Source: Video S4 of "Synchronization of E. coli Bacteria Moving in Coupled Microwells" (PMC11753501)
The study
The authors mould microscopic cavities and channels in PDMS (a transparent silicone), let swimming E. coli enter them from a bulk culture, and track how single cells move when confined. The strain is delta CheA, a smooth-swimming mutant. Most of the work uses circular wells, alone or in pairs.

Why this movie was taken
It tests a trap geometry other than a circle. The structure is a square labyrinth with microchannels 30 µm long and 4 µm wide; the mould features are 2.5 µm high. It is a single panel of label-free transmitted light (called phase contrast in the text, bright-field in the methods), with a 100x oil objective, at 30 °C in LB medium. There is no fluorescent marker; grey levels are optical contrast only. The caption refers to a single cell in the labyrinth; other cells may be visible. Recordings in the study were typically taken every 0.23 s, but the interval for this movie is not stated and no clock is printed. Scale bar 10 µm.

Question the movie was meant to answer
How does an E. coli cell move when confined in a square labyrinth of narrow channels?

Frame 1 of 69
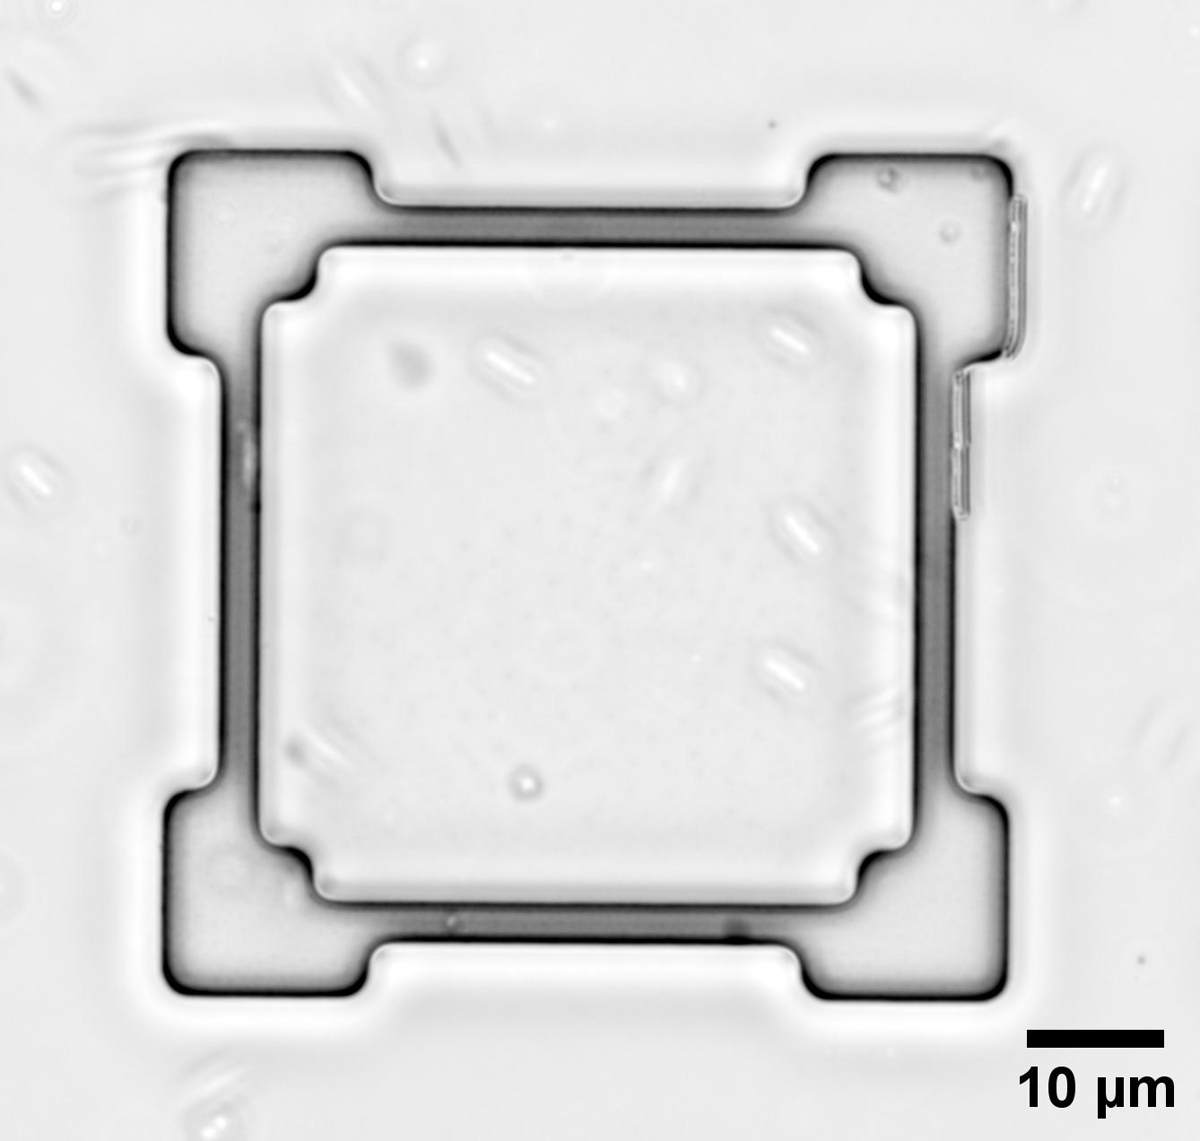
The system is a flagellated *E. coli* cell swimming in a ring-shaped circuit: four straight channels join four wider corner chambers around a solid PDMS island. From other work, proton-driven motors turn several helical filaments, which bundle behind the rod and push it while the body counter-rotates. Normally CheA phosphorylates CheY, and CheY-P switches motors to clockwise rotation, causing tumbles. Without CheA, the motors stay counterclockwise and the cell runs almost without tumbling, so turns should come mainly from walls, hydrodynamics and rotational diffusion. Near surfaces such cells tend to align with walls or curve. A body about 1 µm wide fits a 4 µm channel easily, but body plus bundle is probably too long to turn round there freely. The experiment asks whether the cell follows walls through each chamber into the next channel, and whether it keeps its direction.

At this moment a slender object lies lengthwise in the left channel, against the island wall. It is probably the confined swimmer, already wall-aligned, though one frame cannot show movement or heading. The blurred rods over the island and outside the circuit are probably cells in another focal plane. The sharply outlined strips along the right outer wall are too long and straight to call cells with confidence.

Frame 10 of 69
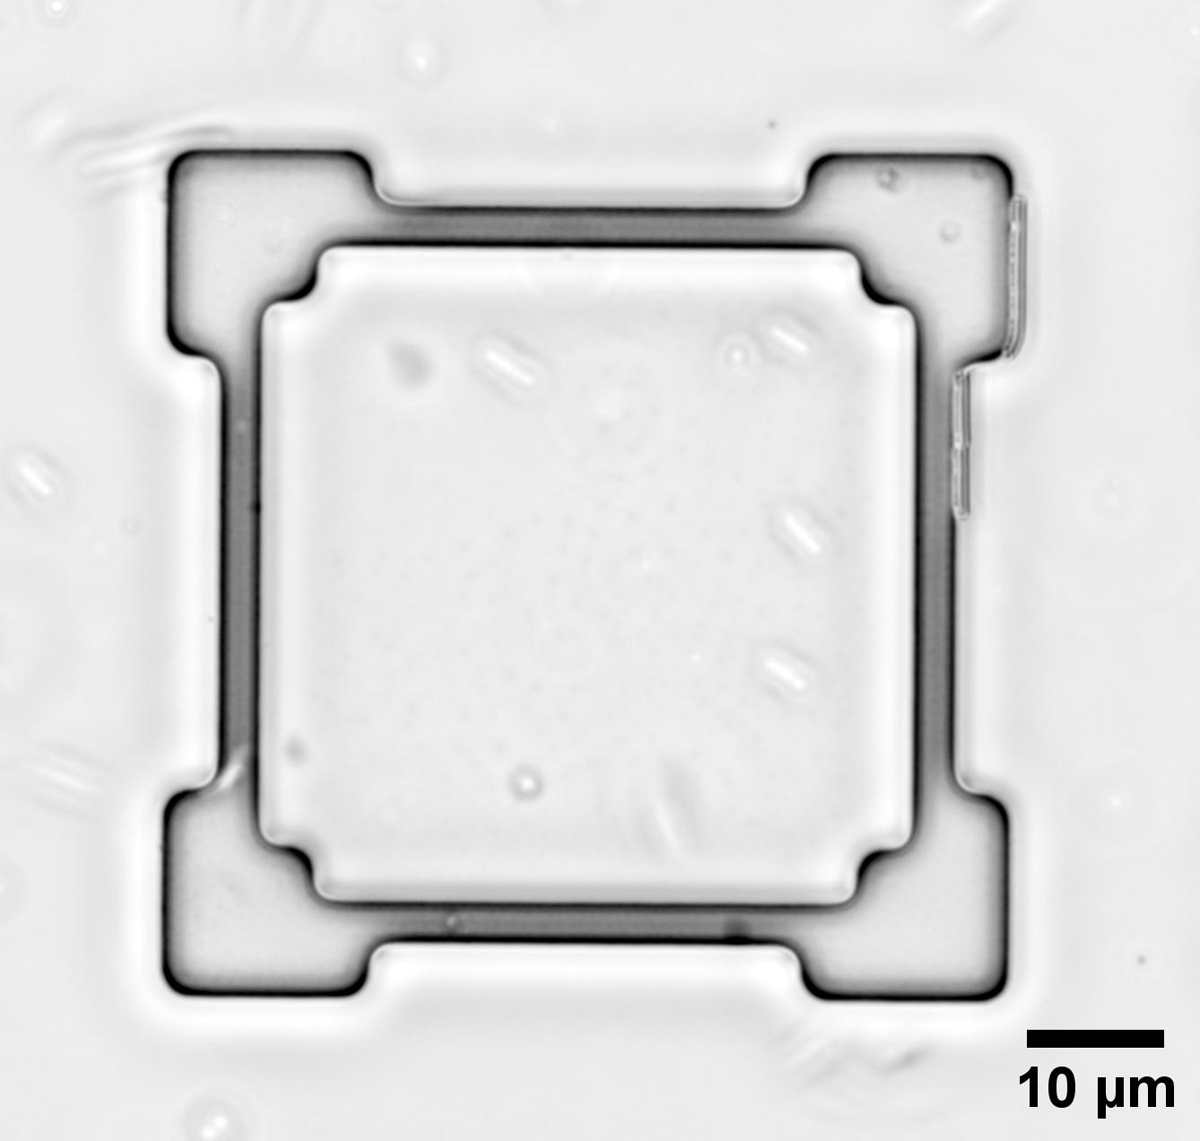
Chamber walls are steering smooth-swimming cells into the channels, and some cells are probably joining the circuit from fluid above. In the lower-left chamber, a rod meets the outer wall nearly head-on and advances only 0.5–2 µm per frame. It then rotates parallel to the wall, slides along it and bends round the rounded shoulder, and is now entering the left channel. Probably the flagellar bundle keeps pushing while contact and hydrodynamic torques turn the body, so reorientation is slower than straight swimming and needs no tumble.

Another rod, blurred at the island edge, sharpens obliquely in the right channel, aligns with the outer wall and runs clockwise into the lower-right chamber at 4–5 µm per frame (roughly 20 µm/s if the usual 0.23 s interval applies).

The object first seen in the left channel swims the other way, anticlockwise, at about 5.5 µm per frame. Mid-channel it meets a rod slanting in from over the island. Afterwards one rod climbs to the upper-left chamber at 6–7 µm per frame, while a blurred one continues beyond the outer wall. Either the newcomer turned up the channel and the first cell left, or the newcomer passed overhead and the first cell turned back. In other work, jammed *E. coli* whose motors cannot switch can still reverse head to tail (PMC7326100).

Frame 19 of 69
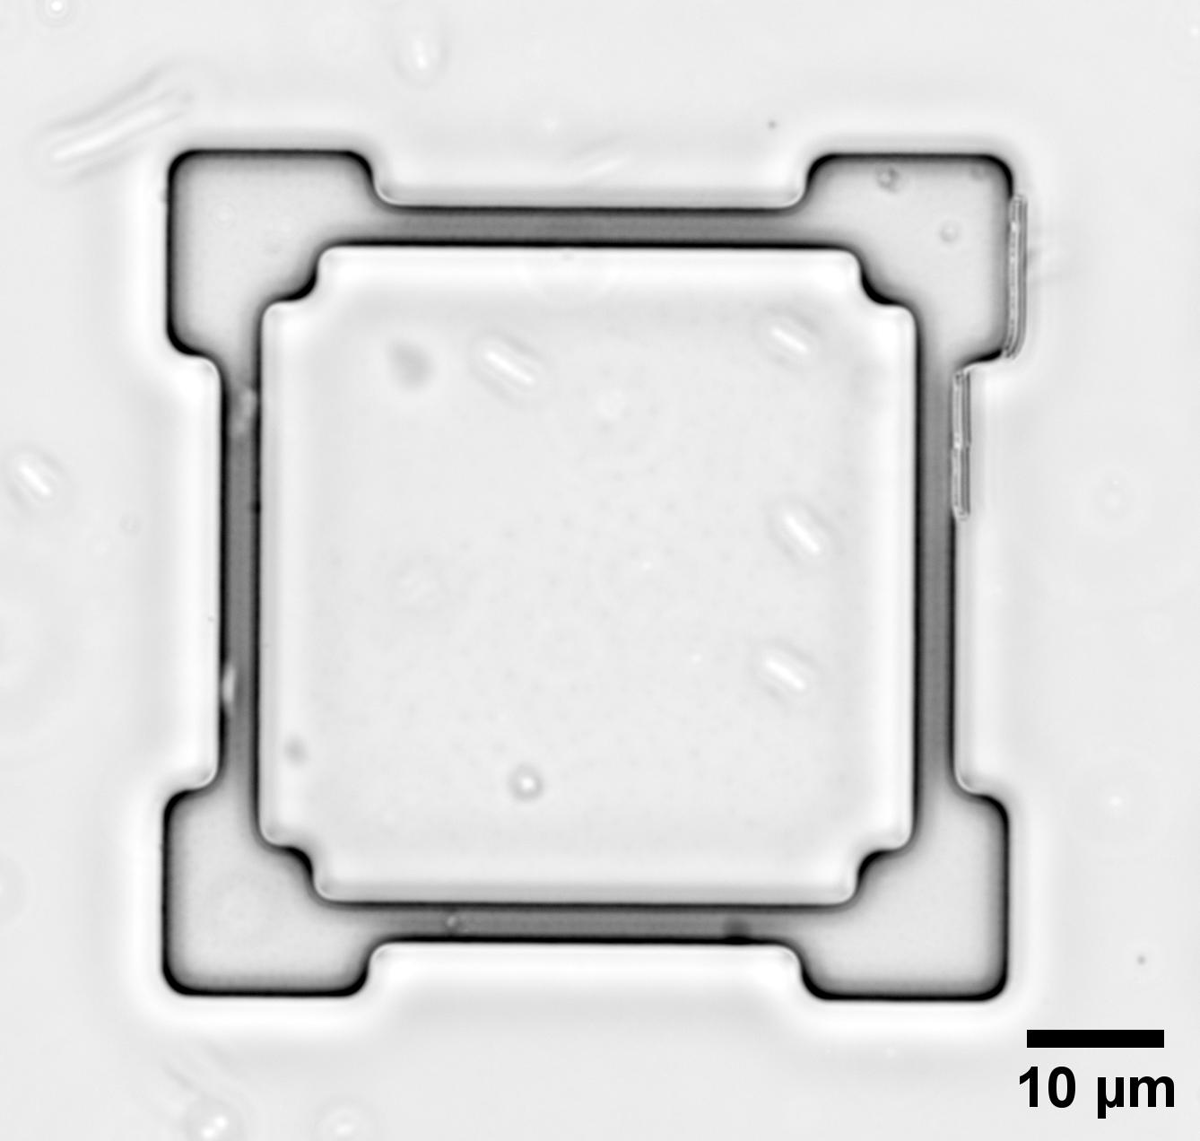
The left channel is now carrying two-way traffic, and the smooth swimmers probably pass each other rather than turn back. The cell that rounded the lower-left shoulder leaves the outer wall, aligns along the island wall and climbs at about 3 µm per frame. A second cell arrives as a blurred rod outside the channel, crosses the outer wall ahead of the climber and slants to the island wall, where the two overlap. They then separate, one nearing the upper-left chamber and the other heading down the outer wall at 4–5 µm per frame.

The climber's pace is unchanged across the meeting and the newcomer's speed carries on downward, which fits passing; two 1 µm bodies can fit abreast here. The climber briefly blurs just afterwards, as if tilted by contact. A rebound would need both to exchange speeds, so it is less likely, but unmarked cells this close cannot be told apart with certainty.

The newcomer joins the circuit from above and travels anticlockwise, so the labyrinth imposes no single direction. The climber's switch of walls suggests that wall-following is not permanent capture: the exit angle from a shoulder probably sends a cell across to the opposite side.

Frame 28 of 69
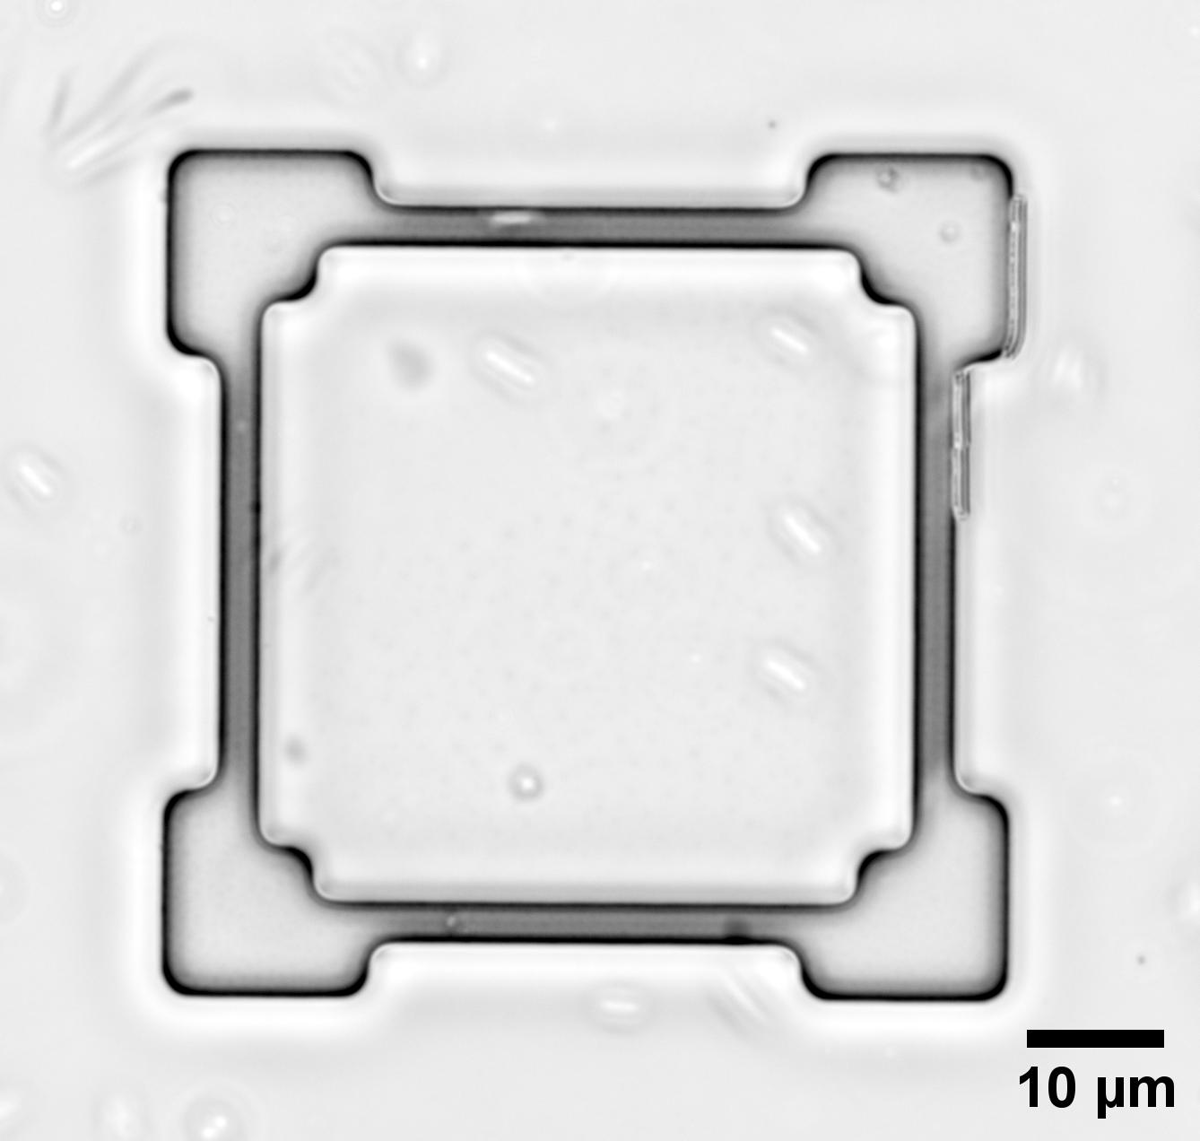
The slower smooth swimmer now links two channels in one continuous clockwise turn, probably guided by the island rather than by the chamber's outer wall. It leaves the left channel along the island, swings close around the stepped corner and enters the upper channel obliquely, then straightens beside its outer wall. It keeps about 3 µm per frame throughout, so unlike the cell that met a wall head-on, it does not stall. Steric contact and hydrodynamic attraction probably hold it near the corner; curved swimming near the floor or ceiling could also contribute.

Beside that corner a faster rod comes the other way. It sharpens at the end of the upper channel, crosses within about 3 µm of the swimmer at 7–8 µm per frame and slows at the outer wall before vanishing. Neither turns back, though the rod may have been above the swimmer.

The earlier descending cell continues into the lower-left chamber at 4–5 µm per frame, reaches the outer wall and slides to its corner; a blurred rod then appears beyond, so it probably left over the wall. Both cells of the channel encounter kept their directions and speeds, supporting passing.

Separately, a dark streak crosses the left channel's wall onto the island, so that cell must lie outside the labyrinth's plane.

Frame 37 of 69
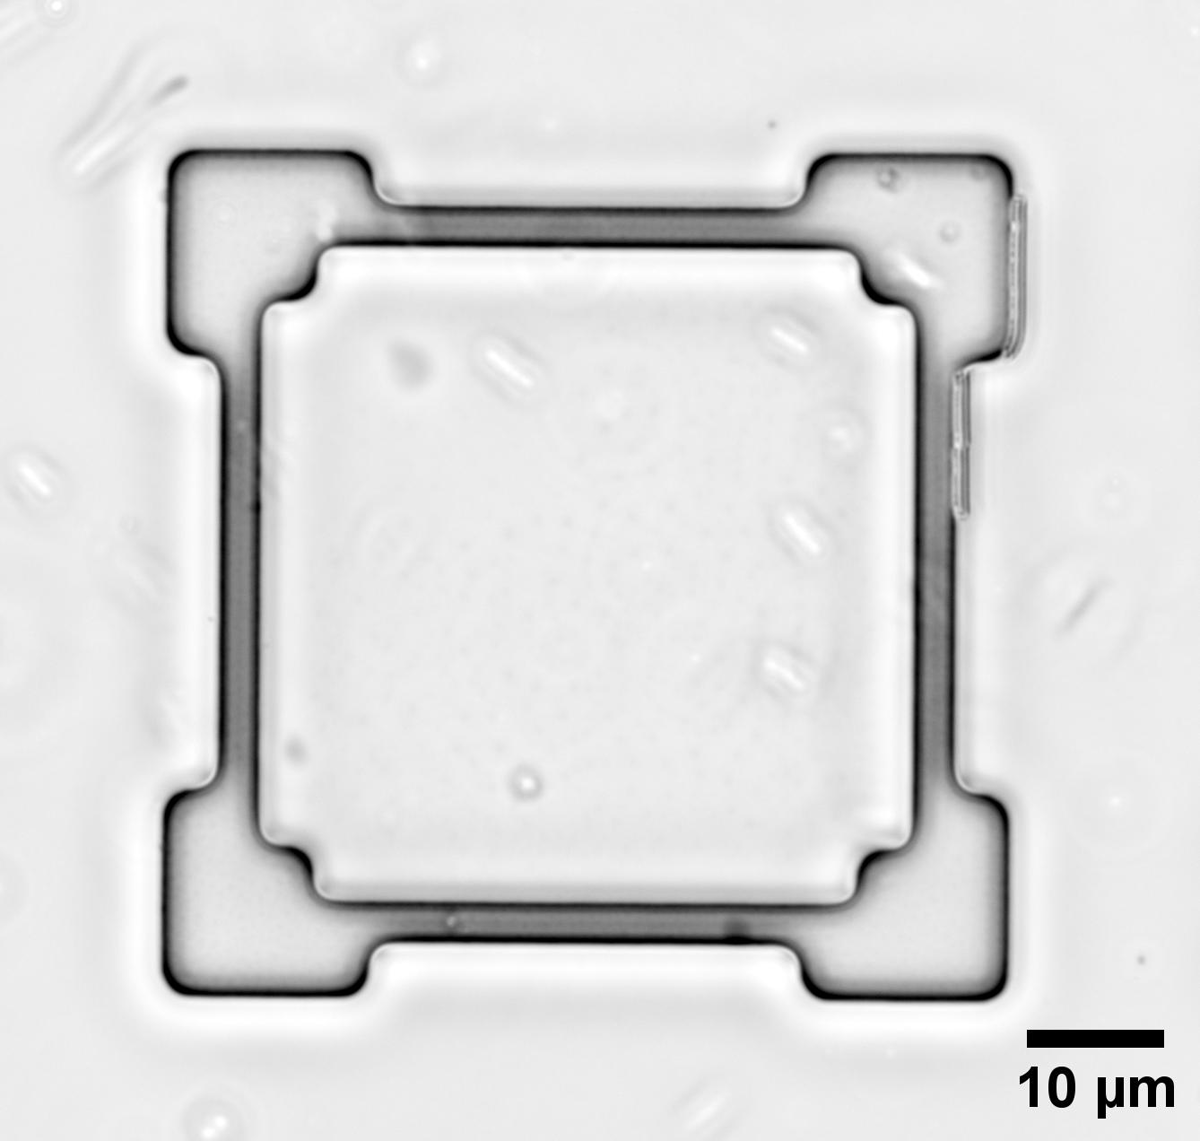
The slower smooth swimmer runs the rest of the upper channel without reversing and begins a second right-hand turn, keeping its clockwise course. Along the channel it stays parallel and close to the outer wall at a steady 3.4 µm per frame (about 15 µm/s if 0.23 s applies), as expected if its flagellar bundle pushes without interruption. Where the wall ends, the cell does not follow the rounded shoulder into the upper-right chamber. It continues across the opening, then bends round the stepped island corner, now pointing obliquely toward the right channel, slowing only slightly.

It leaves the outer wall and starts turning roughly 2 µm from the island, so direct contact is unlikely to start the turn. This weakens my emphasis on steric guidance: curved swimming near the floor or ceiling, perhaps with longer-range hydrodynamic attraction, is now more plausible. Such a bias could link channel to channel by a shortcut that skirts the chamber's outer walls. The descending cell cannot be followed further.

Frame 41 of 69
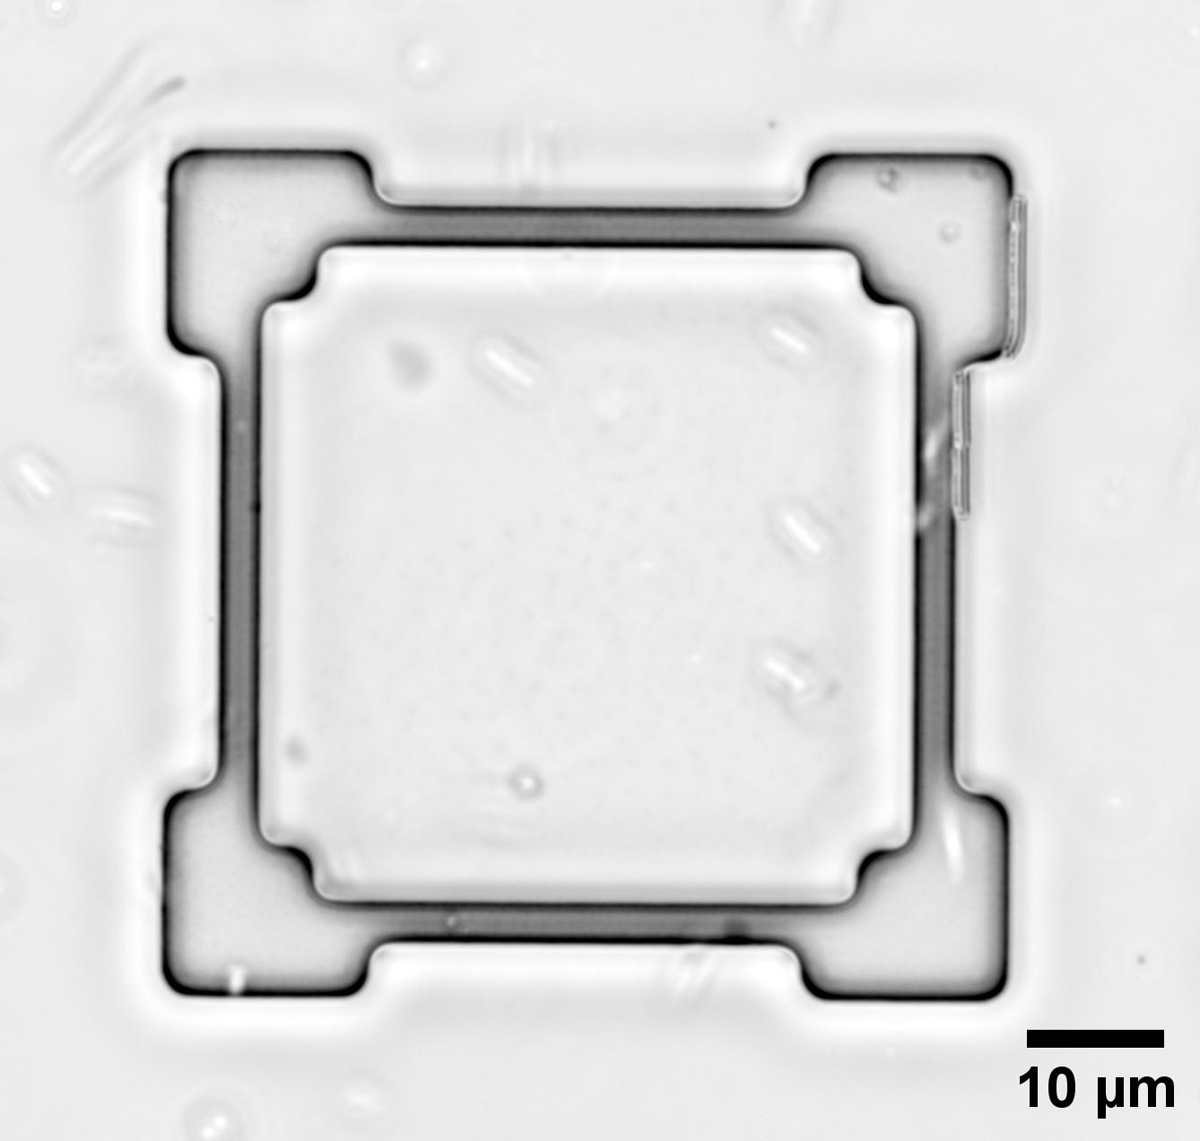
The slower smooth swimmer completes its second corner and enters the right channel, still clockwise and without reversing. Its curved shortcut across the upper-right chamber takes it to the channel's outer shoulder; it straightens briefly along that wall, then angles toward the island. It keeps roughly 3–4 µm per frame, so the wall probably redirects it while the bundle pushes steadily, and alignment is again temporary.

Ahead, a faster cell has probably just been captured from above: it crosses from the island edge as a blurred rod, sharpens obliquely in the right channel, aligns with the outer wall and slides into the lower-right chamber, also clockwise. In the lower-left chamber, a cell that came over the left shoulder runs down to the outer wall, meets it almost end-on and slows, repeating the earlier head-on pattern.

Other cells seem to ignore the walls. One crosses the island corner and leaves over the outer shoulder of the upper-left chamber; another curves from over the island into the right channel's area, just ahead of the slower swimmer. Rods that stay blurred probably swim above the labyrinth, while those that sharpen and align have probably dropped in.

